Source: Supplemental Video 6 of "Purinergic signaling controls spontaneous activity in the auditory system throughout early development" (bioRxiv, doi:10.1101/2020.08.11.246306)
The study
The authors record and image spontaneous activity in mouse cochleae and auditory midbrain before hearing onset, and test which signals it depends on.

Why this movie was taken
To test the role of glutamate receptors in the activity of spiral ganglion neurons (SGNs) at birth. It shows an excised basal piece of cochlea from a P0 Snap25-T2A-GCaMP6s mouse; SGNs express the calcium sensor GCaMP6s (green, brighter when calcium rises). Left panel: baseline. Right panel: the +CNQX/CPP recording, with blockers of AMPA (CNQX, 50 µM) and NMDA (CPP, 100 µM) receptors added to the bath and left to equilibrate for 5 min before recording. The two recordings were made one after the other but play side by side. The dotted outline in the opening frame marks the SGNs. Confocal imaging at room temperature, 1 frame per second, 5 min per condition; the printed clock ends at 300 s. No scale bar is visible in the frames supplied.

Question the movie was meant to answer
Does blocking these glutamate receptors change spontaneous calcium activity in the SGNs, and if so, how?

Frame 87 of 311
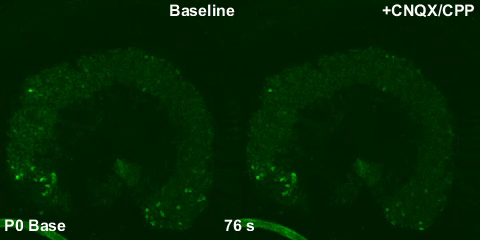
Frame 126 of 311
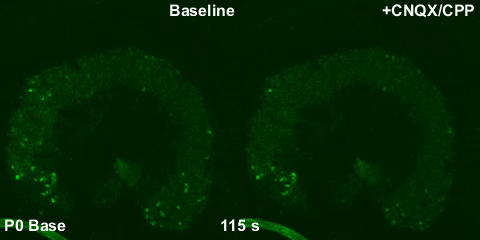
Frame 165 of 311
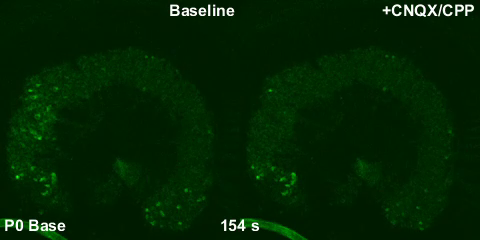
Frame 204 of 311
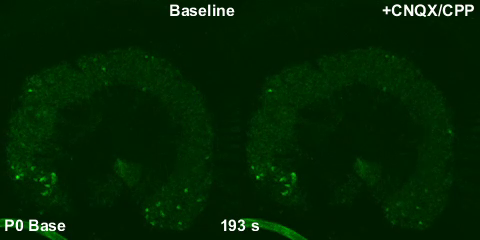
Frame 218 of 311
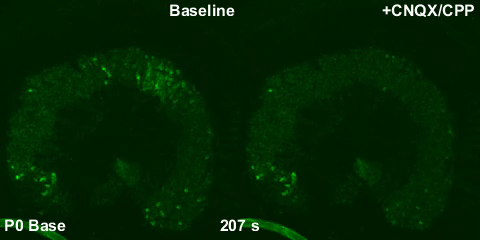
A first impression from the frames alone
The same individual neurons on the outer margin fire repeatedly with and without glutamate receptor block. Seen in frames: two somata at matching positions light up alone in both recordings. The one past the top of the arc is active at baseline near 69, 202 and 264-269 s, and under CNQX/CPP near 87, 250 and 295-300 s. The mid-limb one is active at baseline near 87-96 s, and under block near 60, 87, 149, 193 and 220 s. Neighbours stay dim, and some rises last about 10 s. This is stronger than noting that isolated cells survive, because individual neurons seem to keep their own activity when the shared input is gone. Established: ATP excites type II neurons before hearing, and their somata tend to lie toward this edge at somewhat older ages. Inference: they could be type II neurons, intrinsic pacemakers, immature cells that have not yet formed a synapse, or injured cells. Such a glutamate-independent class would be unusual beside the near-complete block of the other neurons.

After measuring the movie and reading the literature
Two newborn ear neurons outlast synapse block
In one piece of newborn mouse cochlea, two nerve cells on the outer edge of the ganglion keep producing separate calcium rises both before and after glutamate receptors are blocked, while nearly all other cells fall silent.

What cannot be settled comes first: this is one explant, no other movie has the drug, and nothing identifies the cells or the source of their activity. A test of burst participation came out against my first reading.

Most spiral ganglion neurons here fire in dense local bursts that vanish when AMPA and NMDA receptors are blocked. The first reader noticed two outer-margin somata lighting alone in both recordings. That is confirmed for both. The recordings register to 0.1 pixel without drift and the somata keep similar resting brightness. The upper cell has five events at baseline and five under block; the lower has three and nine, rising 30-89% over the local baseline. Bright but steady somata fluctuate far less. A third cell, beside the cut end, also has seven and seven. Of 111-118 baseline-active sites only two or three have any event under block.

I had thought these cells were also uncoupled from the shared bursts. In three of five cell-burst pairs they respond at less than half the strength of their surroundings, but in the other two they respond as strongly. Among 255 pairs from other somata, 25-35 are weaker than those three, and so are 12-14 of 43 at the outer edge. Weak participation is common, so it says nothing special about these cells, and they may well receive synaptic input.

The survivors lie nearer the outer edge than baseline-active cells (p about 0.02, n=6-10). This was tested after the fact, weakened to p=0.056 or vanished with cruder outlines, and has no parallel in the MRS2500 movie. Repeated solitary firing at baseline does not predict survival: of the two strongest such cells, one went silent.

Intrinsic activity in neurons of unspecified class is the likeliest cause, as an inference. Stress at the cut, flattened surface is the main rival. Position does not point to type II neurons, which at P1 are spread through the ganglion and make up a quarter of it, and whose synapses, in rat at P7-9, are AMPA-type.

The source paper already reports isolated, uncoordinated transients under CNQX/CPP, suggests a cell-intrinsic origin and plots repeat peaks in Figure 8B. Figure 7 shows isolated active regions without drug and similar event widths. Neonatal trigeminal neurons behave comparably. What remains new is small: two or three matched individuals stay active across the drug. Matching cells across the paper's eight pieces, with TTX, a viability dye and peripherin staining, would decide whether they are a class.

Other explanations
(1) Stressed or damaged neurons at the exposed surface, about 22%. For: explant flattened and kept 2-6 h; other survivors cluster at cut ends. Against: resting level stable, events return to baseline, both away from the cuts, and bright steady somata exist that do not flicker.
(2) Type II neurons, ATP-driven or intrinsic, about 10%. For: outer position, sparse. Against: type II somata are spread through the ganglion at P1 and about 26% of SGNs (PMC3207869), so position does not identify them; rat type II synaptic currents at P7-9 are AMPA-type (PMC4874539). Neither test excludes intrinsic firing in a few type II cells.
(3) Residual glutamate input through incomplete block, about 4%. For: B followed one burst normally at baseline (ratio 1.01) and A one (1.28). Against: near-complete silence of other sites; B has 9 events under drug vs 3.
(4) Non-neuronal cells, about 3%: no marker.
(5) Different cells, motion, leakage or compression, about 1%: against, a check.

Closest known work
Nearest: the source preprint itself (opened in passages; no PMC copy found). Same: isolated, uncoordinated, glutamate-independent SGN transients at P0. Left as new: only that two (or three) individual cells are the same ones before and during block.
PMC9522796 (opened, passages): neonatal trigeminal ganglion activity ex vivo not perturbed by DNQX+APV; same kind, different ganglion.
PMC3207869 (opened, passages): type II position and number at P1 and P7; anatomy only.
PMC4874539 (opened, passages): AMPA pharmacology of type II afferents, rat P7-9; no soma activity under block.
PMC10298803 (opened, passages): P7 SGN calcium imaging with the same reporter; other question.
PMC6484507 (opened, passages): ATP waves synchronise outer hair cells; no soma imaging under block in what I read.
PMC8589282 (abstract only): type II afferents activated by ATP and outer hair cell rupture.

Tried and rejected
Claim in my first draft that the two cells largely sit out neighbours' bursts: tested against 255 other soma-burst pairs and 43 outer-edge ones and withdrawn. Leakage, drift, repeated frames: rejected. 'Repeat firers survive' as a rule: not supported; of two sites with >=5 solitary baseline events one survives and (103,68) is silent. Edge bias of uncoordinated cells in general: absent in MRS2500. Type II identity from position: not supported. Depth maps in checks had poor masks. A check was a failed script.

